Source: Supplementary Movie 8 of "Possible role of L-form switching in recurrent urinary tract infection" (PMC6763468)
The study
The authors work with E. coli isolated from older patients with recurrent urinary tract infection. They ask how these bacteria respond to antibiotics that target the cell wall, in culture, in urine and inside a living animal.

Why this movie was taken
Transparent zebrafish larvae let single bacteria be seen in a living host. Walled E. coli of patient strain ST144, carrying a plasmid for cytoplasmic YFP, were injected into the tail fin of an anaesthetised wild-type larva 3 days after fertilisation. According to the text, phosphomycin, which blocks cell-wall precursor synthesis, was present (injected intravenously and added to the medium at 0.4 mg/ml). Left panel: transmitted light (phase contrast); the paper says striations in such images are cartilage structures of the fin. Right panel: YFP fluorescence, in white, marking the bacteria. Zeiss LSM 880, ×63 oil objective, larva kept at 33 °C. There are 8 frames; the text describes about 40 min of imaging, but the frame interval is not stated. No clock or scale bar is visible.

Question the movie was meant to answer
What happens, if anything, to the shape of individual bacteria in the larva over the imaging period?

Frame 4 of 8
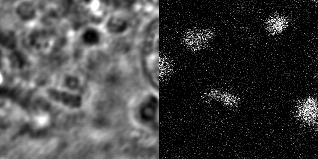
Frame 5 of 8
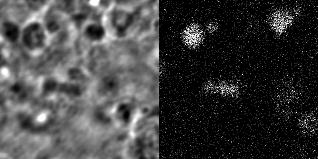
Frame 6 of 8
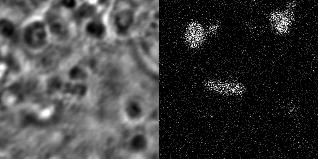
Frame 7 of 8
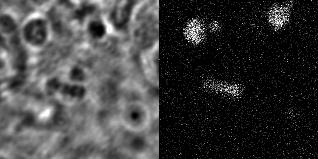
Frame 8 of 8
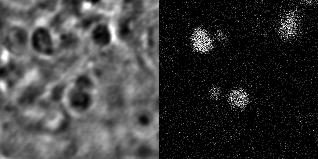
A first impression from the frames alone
A bar-shaped bacterium becomes a near-sphere within one interval and keeps its YFP. Seen: the main body is a bar through frame 7. In frame 8 it is a wide, phase-dark round body with compact, bright YFP, and its weaker partner and the adjoining dark lobe stay beside it. Established: blocking peptidoglycan precursor synthesis makes E. coli spherical if the cell is protected osmotically. Inference: the wall stopped bearing load and the cell rounded inside an intact membrane while in the host. This is the strongest shape change in the movie, but no intermediate was caught and a rod turned end-on would look similar.

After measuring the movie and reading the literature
Rod bacterium rounds up inside a fish larva
In a living fish larva given a cell-wall antibiotic, one rod-shaped E. coli becomes a wider round body between two consecutive frames and keeps its fluorescent protein; this is the event the movie was published to show.

This is one cell, or a touching pair, making one transition in one larva. There is no z-stack and no wall or membrane label, so wall loss, membrane integrity and the cause are not tested for it.

The first reader saw a bar in frame 7 become a round body in frame 8 and keep its YFP. Both channels confirm this. In YFP the core length falls from 25 to 3 px and the width rises from 9.8 to 14.2 px. In transmitted light the dark body goes from about 12 px across to 19-25 px, depending on direction; values near the attached upper lobe are less reliable. The summed YFP does not fall: 34.2k, then 39.7k including the small partner. One clipped plane cannot prove a gain.

Could it be a rod seen end-on? No simulated in-focus standing rod out of 100 reached the observed width. A blurred standing rod could match the width and peak brightness, so brightness alone does not exclude it. Its edges should then be soft, but most phase edges are as sharp as the bar's, and the YFP is flat-topped rather than blurred. Could it be a different cell? The field jumps about 8 px here, but neighbouring structures move together, so replacement is unlikely, not impossible. The focus did change somewhat: the control cell's phase outline also sharpened and widened slightly.

One detail changes. Through frame 7 the YFP bar runs on into the weak left partner; in frame 8 a gap separates them. Whether two cells parted or one left a fragment cannot be told.

In culture with the drug, 2 of 2 followed rods in Movie 4 swelled, and 4 of 5 in Movie 7 became compact round or lens-shaped bodies while one became a pale vesicle. Without osmoprotection, Movie 5 mainly shows lysis. Those swellings pass through bulges; none was caught here. The paper reports rounding in virtually all drug-treated larvae and occasionally without drug. A wall weakened by phosphomycin is the likeliest cause, but that is inferred, and host damage may contribute. Movie 9 shows the reverse change; no second in-larva rounding movie exists to test repetition.

The finding is not new. The Results and Supplementary Fig. 2A show this very cell as rod at 35 min and round at 40 min. Fosfomycin-induced spheres of E. coli are also known in culture. What remains is a measurement: a width increase, retained YFP, and a test that disfavours the end-on view. A fast z-stack with a membrane dye, beside untreated larvae, would settle the rest.

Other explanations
1. Rod of unchanged width turned end-on: about 4%. In focus, 0 of 100 simulated standing rods with the same YFP total reached the real width (maximum 11.2 px against 13.9 px). My first argument that a defocused standing rod should dim was wrong: with YFP total conserved, blurring to the observed width gives a peak of 126-130, close to the observed 134. The defocused version is instead disfavoured by the sharp phase edges and flat-topped YFP. No z data, so not excluded.

2. Replacement by another round cell: about 8%. For: field jump; of the large YFP bodies, the left and right ones leave during the movie. Against: neighbours in register, similar YFP total, small partner beside it.

3. Host damage or cell death as main cause: about 18%, and it can act together with the drug. For: occasional round cells without drug, Fig. 5a,e,f. Movie 10's late round body is not a clean control, because it comes from the same larva as Movie 9, part of the L-form experiment.

4. Bleaching, display or focus artefact: under 3%.

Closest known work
Nearest: PMC6763468 (source, opened in passages plus figures): same cell, same event, same conclusion. Left as new: only the measurements of width and YFP and the end-on test.
PMC7991099 (opened in passages): E. coli with fosfomycin in a microfluidic device converts to L-form or stays as small spheres; not in an animal.
PMC4401780 (opened in passages): V. cholerae becomes viable spheres with phosphomycin, typically from a midcell bleb; different species, not in a live host.
PMC5847170 (opened in passages): Gram-positive L-form conversion in wax moth larvae and macrophages.
PMC9603335 (opened in passages): E. coli L-forms in meropenem; culture.

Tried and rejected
Rejected: 'brighter, so not a defocused standing rod' (a check shows the peak alone cannot tell). Rejected: counting the top-right body (9.7 to about 16 px, YFP 16k to 55k) as a second rounding, because it brightens as a body coming into focus would. Rejected: Movie 10's late round body as spontaneous rounding without drug. Not used: matching the small partner alone (wrong-way shift). Movie 9 widths (15.1 px round, 12.3 px rod) only show that the fit follows a visible shape change; pixel scale may differ and the cell grows. The top-left control cell's phase width went 22.2 to 24.8 px with edges 7.8 to 4.5 px, so focus did shift somewhat there; this is far less than the target's near doubling. No micrometre scale was used: Supplementary Fig. 2's legend gives no bar length.

